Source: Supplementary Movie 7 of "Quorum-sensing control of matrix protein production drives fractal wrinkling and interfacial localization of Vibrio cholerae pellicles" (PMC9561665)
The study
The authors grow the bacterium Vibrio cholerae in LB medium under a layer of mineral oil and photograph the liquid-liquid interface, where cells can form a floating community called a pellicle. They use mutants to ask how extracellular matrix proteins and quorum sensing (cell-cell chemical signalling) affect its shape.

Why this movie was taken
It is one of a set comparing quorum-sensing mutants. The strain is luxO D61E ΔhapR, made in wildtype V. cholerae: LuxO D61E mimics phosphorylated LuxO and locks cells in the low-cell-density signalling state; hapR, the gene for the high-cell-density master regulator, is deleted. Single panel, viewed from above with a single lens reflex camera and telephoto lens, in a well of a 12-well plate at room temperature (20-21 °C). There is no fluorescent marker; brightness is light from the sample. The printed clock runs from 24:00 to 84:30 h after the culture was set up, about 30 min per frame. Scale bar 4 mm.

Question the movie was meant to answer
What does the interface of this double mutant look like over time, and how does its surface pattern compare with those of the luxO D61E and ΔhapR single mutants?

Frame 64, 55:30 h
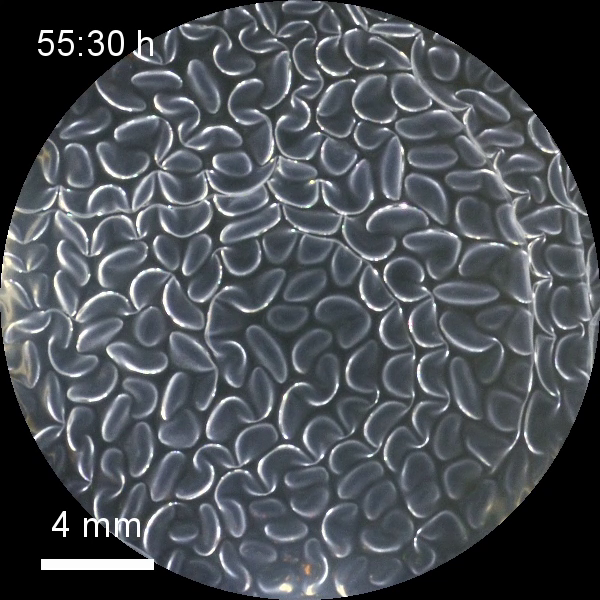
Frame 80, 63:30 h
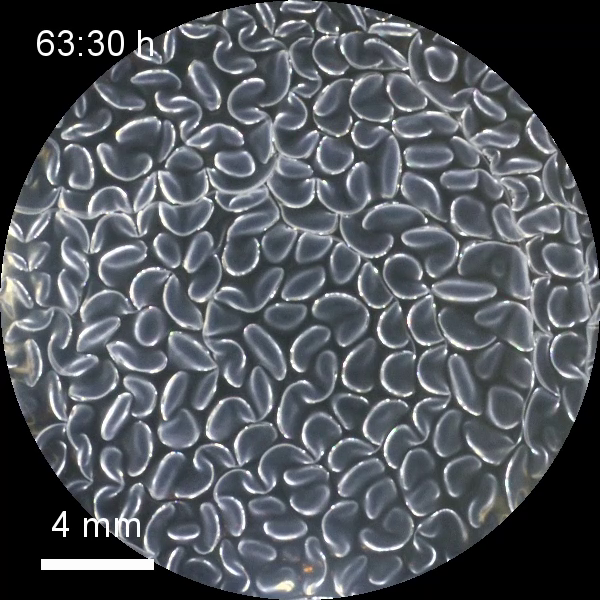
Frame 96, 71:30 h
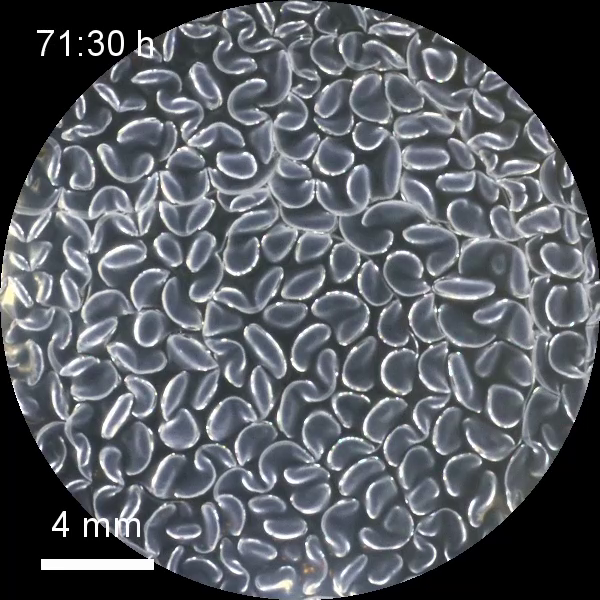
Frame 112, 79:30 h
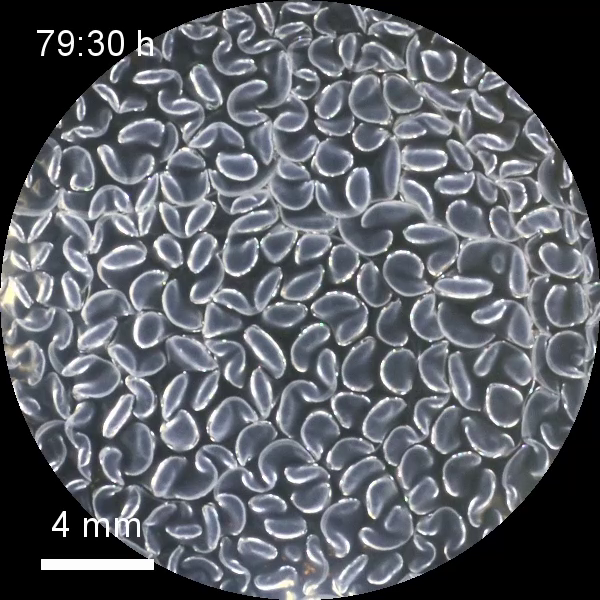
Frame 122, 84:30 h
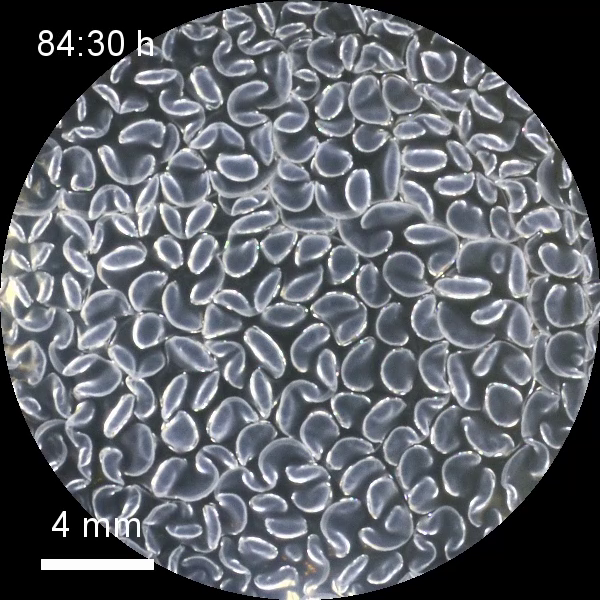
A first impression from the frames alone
A single lobe splits lengthwise into two separate lobes during the supposedly settled phase. At 55:30 one broad lobe hangs from the seam with one continuous rounded lower edge. By about 67:00 to 70:30 a valley runs down its middle. By 75:30 two petal-shaped lobes with their own rims sit side by side, and they remain separate at 84:30. The notes describe lobes keeping their places and neighbours, so lobe fission is not covered. It suggests that growing film can add pattern units after the layout is set, once a lobe becomes too wide for its bending length. Other lobes nearby become indented or hooked without fully dividing. The split is seen; the mechanical cause is inference.

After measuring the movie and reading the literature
Some pellicle lobes slowly crease into paired petals
In a floating film of cholera bacteria, one broad lobe develops a deepening crease and becomes two petals still joined at the tip, and eight other lobes picked by eye in the same film also divide late, for a reason that is not established.

What is missing comes first. The cause of lobe splitting cannot be settled here: the movie holds no heights, and my two attempts to outline every lobe failed because touching rims merge. There is no rate, and no test of whether wide or bent lobes split more often.

A floating film of V. cholerae that grows without room to spread buckles into lines, which bend into zigzags and break up into lobes. The first reader saw one lobe divide after that layout was set. The change is real. At 55:30 the lobe has one bright rim. An inner rim then sharpens on its right half, from 1.25 times the valley to 2.98 at 75:30 and 3.26 at the end, and later one on its left half. Frames are steady and not repeated.

The description needs correcting. The valley is not new: a faint notch dates from the first bending of the ridge, and a weak dip is present at 55:30. The petals remain joined: the rim across their tip is three times as bright as the groove below at the last frame. Nor is the event unique. Of 12 other candidates followed by eye, 8 divide clearly, 3 partly, and one was already hinged. The lobe directly beneath split about 20 hours earlier. One lobe followed in each of Movies 5 and 9 did the same, but soon after ridges formed; three other movies were not followed lobe by lobe.

The proposed cause, widening past a bending length, is not shown. The lobe's outline stays at 45-48 pixels, about 1.6-1.7 mm, although it gains 3 pixels late, and a neighbour that looks wider does not divide. My preferred guess, an inherited crease sharpened by continued compression, fits the notch and the bent shape of 6 of 9 clear splitters. Against it, 3 of 9 are fairly straight and some bent lobes do not divide. I put it near 55%. Two shallow crests that lighting only gradually revealed remain possible, since the valley floor never darkens.

The parts of the source paper I read do not describe splitting; Methods were not reached. Fig. 5e shows the petals without comment, and is labelled 68 h although it resembles the movie at 80-84 h. The nearest known result, the group's 2021 paper, already reports finer wrinkles appearing along ridges as the film expands. What is left is a single-lobe history, with eight companions, in one well of a strain scored as lacking fractal wrinkling: a modest new case of known refinement.

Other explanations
(a) The reader's width threshold, about 20%. Against: outline 45-48 px while the lobe splits; a lobe at (237,180), wider by eye and not measured, does not divide by f122. For: width rises 3 px (about 0.1 mm) from f96 to f120, while the left inner rim sharpens; film length hidden out of plane could grow, so a threshold on true length is not excluded. Length against splitting was not testable (only 1-3 of 12 splitters isolated). 
(b) Two crests already present and only revealed as light or opacity changes, about 20%. For: notch and dip exist by 55:30, field and petals brighten, valley floor flat, and the reader named this as what would refute the finding. Against: the inner rim rises 2.6-fold over the valley in the same frame, and other lobes crease at varied orientations and times. A mild form, shallow crests that deepen, overlaps the best guess. 
(c) Early, slow entry into the fractal wrinkling cascade, about 5% as a separate cause; overlaps the best guess. For: intermediate rbmA and fractal dimension about 1.15 by eye in Fig. 5g,h. Against: n.s. from luxO D61E in Fig. 5h. 
(d) Drift, splice or encoding artefact, under 1%.

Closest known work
PMC8157956 (opened in part), same group, PNAS 2021: after curved secondary ridges form, 'wrinkles of smaller and smaller wavelength' emerge along them as the film expands. Same: a growing V. cholerae pellicle adds finer units after the ridge layout is set. Differs: population spectra, no single-lobe history, and not this quorum-sensing mutant. Left as new: a followed history of one lobe, plus 8 others by eye, dividing late in a strain scored as lacking fractal wrinkling. PMC9561665 (source, opened in part): shows the end state only. PMC12188252 (opened, keyword passages): theory of growing layers that add ridges in the space between old ones; differs as insertion between wrinkles, not creasing of a lobe. PMC6453567 (not opened; search listing): wrinkling of V. cholerae biofilms. Searches 32, 33, 38 listed nothing closer.

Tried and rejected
Two automatic segmentations merged touching lobes; their counts and p-values are discarded, and no width, length or solidity test stands. Complete separation: rejected, tip rim persists. A single unique event: rejected. Splitting confined to the late phase: rejected. Clear widening as trigger: not seen in plane, apart from 3 px after f96. Drift or repeated frames: rejected. Corrected from my first draft: the lobe below split about 20 h earlier, not seven; D is excluded from the count; the bent-lobe explanation was lowered from 75% to 55%.

